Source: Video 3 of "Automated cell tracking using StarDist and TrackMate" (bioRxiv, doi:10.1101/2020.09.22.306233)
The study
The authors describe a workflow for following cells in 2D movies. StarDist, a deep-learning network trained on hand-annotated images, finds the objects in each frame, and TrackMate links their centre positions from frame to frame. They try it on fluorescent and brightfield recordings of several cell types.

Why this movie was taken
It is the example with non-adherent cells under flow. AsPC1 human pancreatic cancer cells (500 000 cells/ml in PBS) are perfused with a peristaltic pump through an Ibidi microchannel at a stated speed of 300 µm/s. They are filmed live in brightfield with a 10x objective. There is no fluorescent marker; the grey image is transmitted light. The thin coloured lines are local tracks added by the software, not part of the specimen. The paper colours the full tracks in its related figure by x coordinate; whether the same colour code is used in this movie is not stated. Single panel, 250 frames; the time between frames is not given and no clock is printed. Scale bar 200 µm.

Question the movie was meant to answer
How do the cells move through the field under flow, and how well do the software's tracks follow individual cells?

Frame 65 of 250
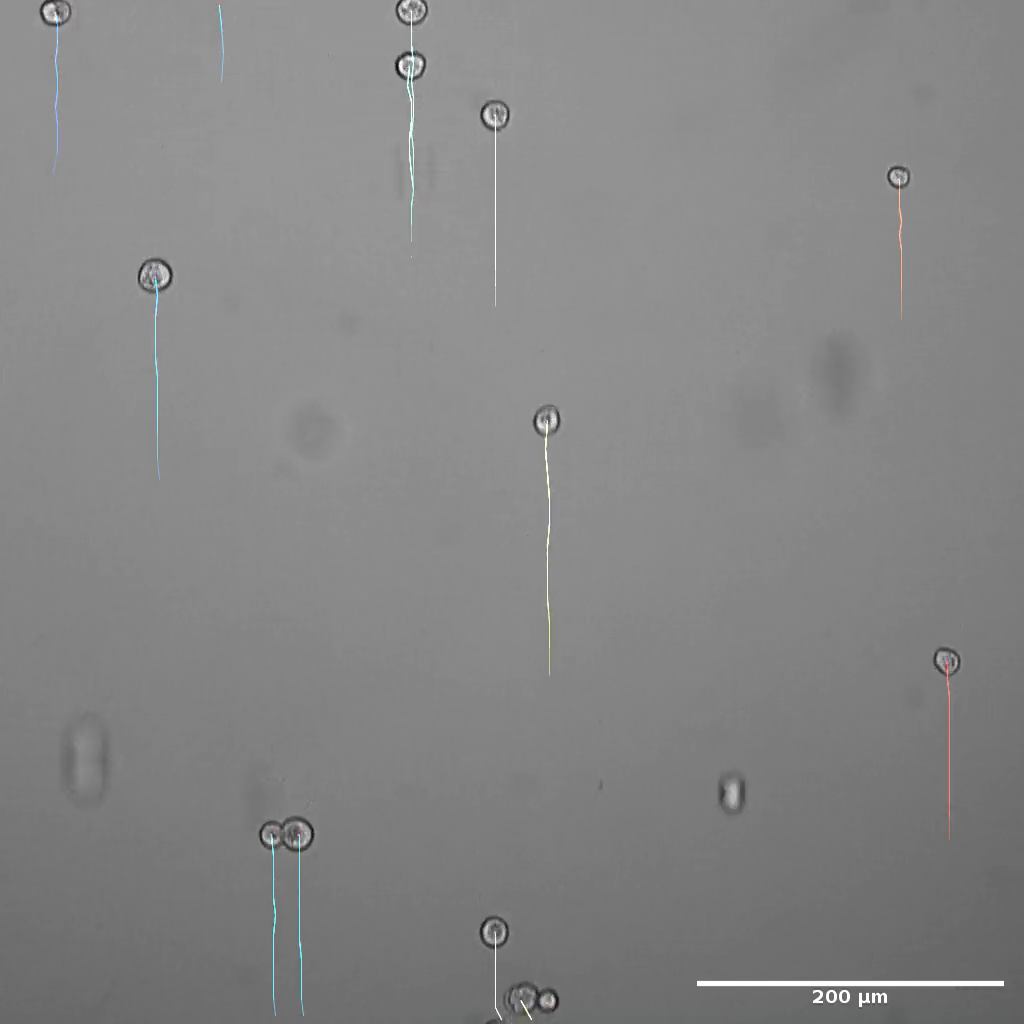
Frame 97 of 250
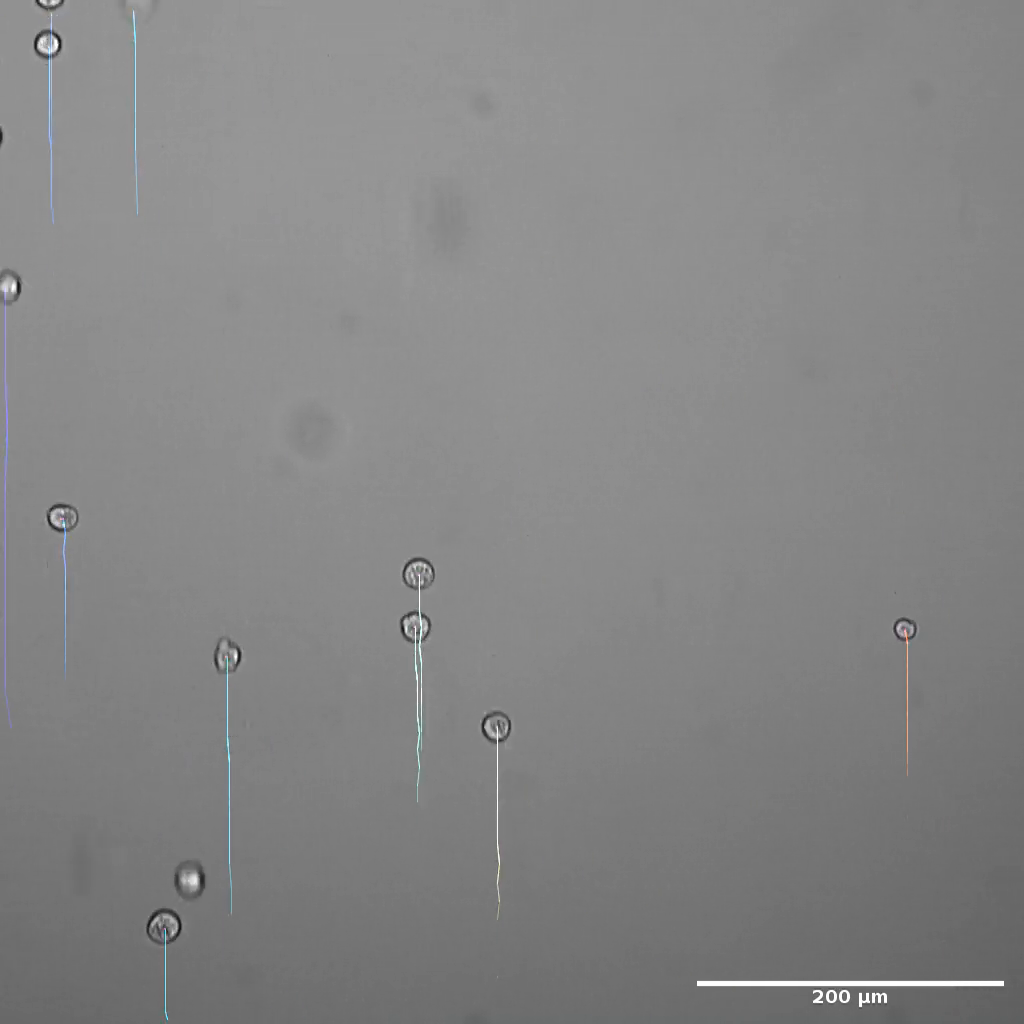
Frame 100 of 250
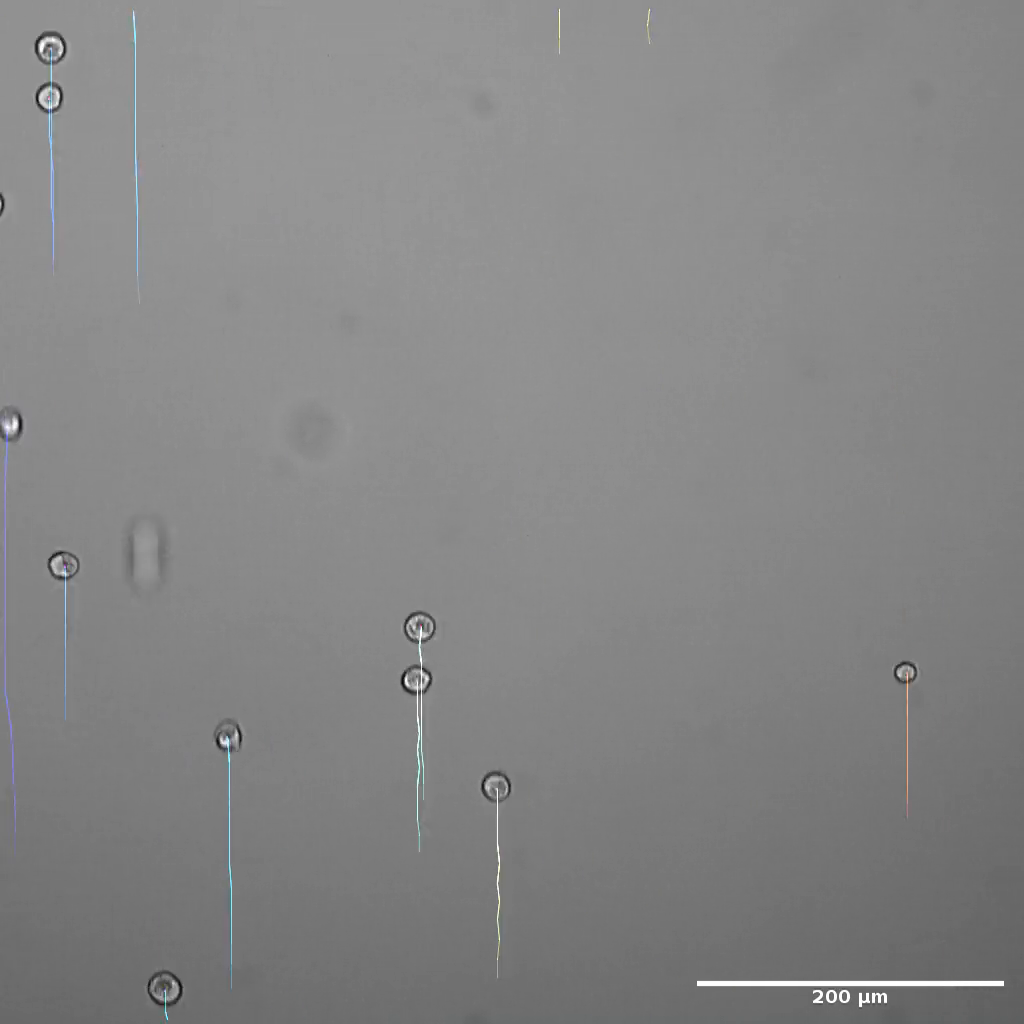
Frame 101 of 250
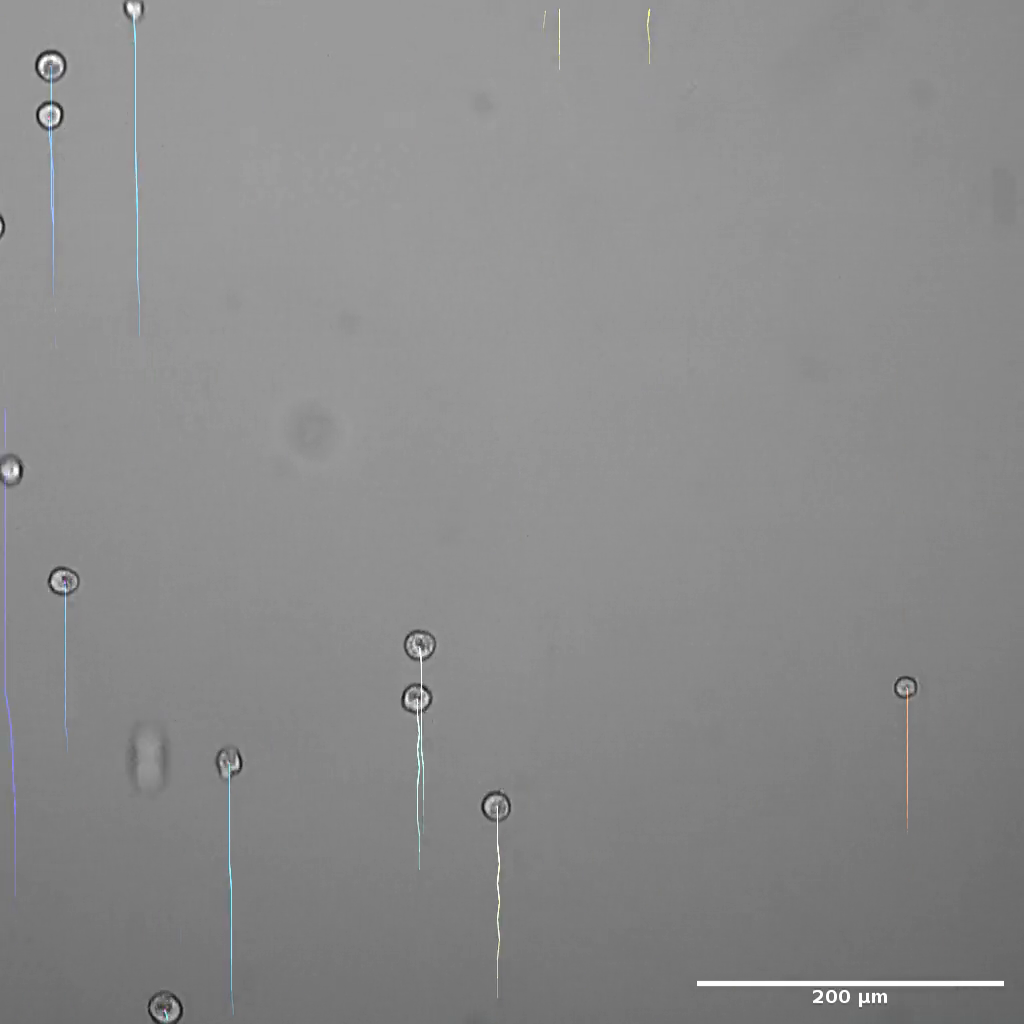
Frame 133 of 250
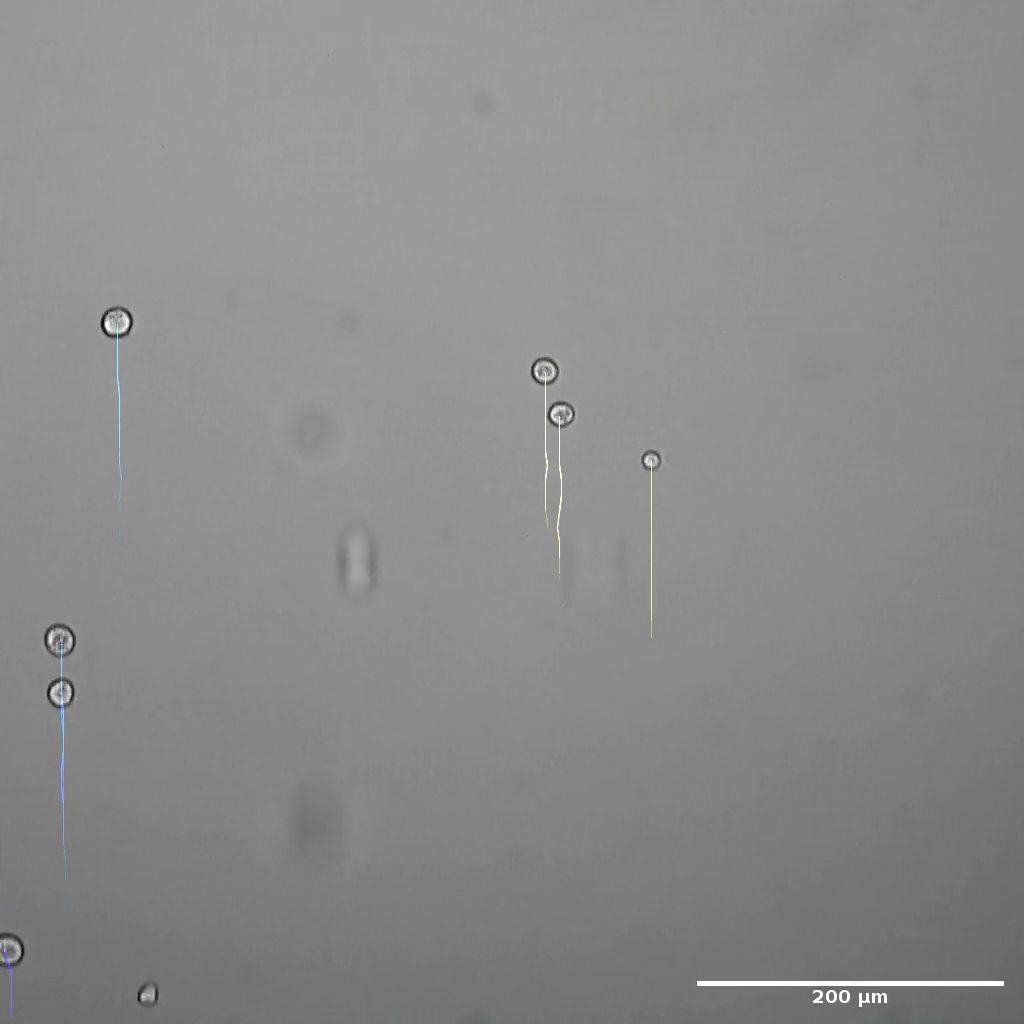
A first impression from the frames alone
Settling gives the movie a hidden clock and tests what 300 µm/s means. Frames: one cell slows from about 18 to 15 µm per frame over some 36 frames, another from about 22 to 19 over some 32. Rolling once in 9-10 frames implies a shear of about 1.3-1.4 per frame if the cells turn freely, so each sank only about 2-3 µm. Established physics, with an assumed cell-PBS density difference near 50 kg/m3 and wall-hindered Stokes settling, puts that at about a second. That implies tens of milliseconds per frame. The slow cells would then travel at roughly 300 µm/s, so the stated speed would describe near-wall cells. If 300 µm/s were instead the mean channel flow, the interval would be several times longer and the cells would be sinking surprisingly slowly.

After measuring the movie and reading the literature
Sinking cancer cells hint at missing frame time
Five of nine single cancer cells drifting just above the slowest layer slow clearly, probably because they sink; if they have ordinary cell density, frames are hundredths of a second apart and the quoted 300 µm/s describes cells near the wall rather than the average flow, but neither density nor height was measured.

What could not be tested comes first: nobody measured cell height, cell density or frame interval here, and the raw file could not be opened. Settling is therefore an inferred cause, and any time in seconds rests on an assumed density.

A cell that falls through flow near a wall enters slower fluid. The first reader saw two cells slow and read this as a clock.

The slowing is real. Cell 12 (frames 50-90) goes from 17.9 to 15.0 µm/frame and cell 21 (frames 101-134) from 21.3 to 18.5. Of nine single cells analysed, five slow clearly, three weakly and one hardly. Among 26 slow-layer tracks the mean acceleration is near zero, neighbours in the same frames keep their speed and dust stays still. That excludes pump drift, stage motion and channel taper.

Support for descent is good but uneven. Faster cells roll faster, every 8.4-9.4 frames for cells 1, 12, 14, 21 and 30, but every 10.1 for cell 29, against 10.9 in the slow layer. Focus drifts in cell 21 and several others beyond slow-layer scatter, but not clearly in named cell 12. A touching pair even speeds up.

Shear is about 1.4-1.5 per frame if cells turn freely. A 400 µm channel would then run at about 145 µm/frame at mid-height; the fastest objects mostly run at 116-139, one short track at 166. The five steep sinkers thus dropped about 1-4 µm.

With 50 kg/m³ excess density these five give 15-35 ms per frame; reasonable changes in density, temperature, radius and shear widen that to 6-76 ms. The slow layer at 300 µm/s means 37 ms, the channel mean at 300 about 0.3 s. The longer value needs all nine cells to be within 8 kg/m³ of buffer density, which I judge unlikely. But four of the nine give only 1-18 ms, so the cells disagree several-fold: the clock separates tens from hundreds of milliseconds and no more.

All near-wall cells also share a 3.4% ripple every 3.68 frames. Pump rollers or uneven frame timing would fit, and the fastest objects did not confirm it.

The passages read of preprint, supplement and published version, and both figures, report neither interval nor slowing. Wall-hindered settling is established; what is new is its use on this movie's missing time base. It matters because the two readings differ nearly ninefold in wall shear. The decisive check is the raw file's timestamps.

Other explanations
1. Pump slowing: would slow all cells; slow-layer acceleration is near zero. 2%.
2. Shared pulsation: real (3.68 frames, about 3.4% of speed) but fitted out, and too short to make a 30-frame trend. 2%.
3. Optical or channel taper: slow layer is flat along the same path. 1%.
4. Tumbling of irregular cells: adds scatter and may explain pair 7 and part of cell 14; tracks of 12 and 21 cover about 4 turns each, which should average it. 6% for the named cells.
5. Nearly neutral cells and a long interval (0.3 s, mean flow = 300 µm/s): fits the same geometry, and focus cannot exclude it. Needs every one of the 9 cells to be within 8 kg/m³ of the buffer. 20%.
6. Lift opposing gravity: could help explain the weak sinkers; by estimate inertial lift is about a hundredth of cell weight. Not measured, and cannot cause sinking.

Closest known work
Nearest opened: PMC8217179 (passages read), beads sedimenting near a flat wall by digital holography with wall-hindered Stokes theory. Same settling physics; differs in quiescent fluid, beads and measured height. Left as new: only applying it to estimate the unstated time base of this movie.
PMC7670479 (passages read), published version of this study: same 300 µm/s, no interval, no analysis of the speeds.
PMC8222393 (passages read), same kind of Ibidi slide and an Ismatec pump at "400 µm/s"; passages do not say whether mean or near-wall.
PMC12909970 (passages read), cell-density method; no AsPC1 value in those passages.
PMC4926118 (holographic near-wall flow; title and abstract opening only), not opened.

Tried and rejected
- Pulsation as second clock: 0.272/frame, proportional to speed and in phase from 11 to 27 µm/frame. Pump rollers or uneven frame timing fit equally, and the true frequency may be aliased; no interval follows. 
- Rolling-shutter timing: no measurable phase change with image row.
- Height-dependent pulsation lag: objects at 60-100 µm/frame gave amplitude 0.028 in a similar phase, but those above 100 gave 0.004 with an undefined phase, and a blind frequency search in fast tracks did not recover 0.272. This goes against a ripple shared by the whole channel, or the short tracks cannot resolve it.
- Focus of cell 16 in a check used padded edge pixels; not used as evidence.
- Cells 13, 34, 35 passed the 13 µm/frame cut but are large (radius about 11 µm) and move as resting cells would; not counted as non-sinkers. Judgement, not measurement.
- Some slow-layer rolling peaks fell at half-period with low correlation and were dropped. A check returned nothing and was rerun. 
- No AsPC1 density found.

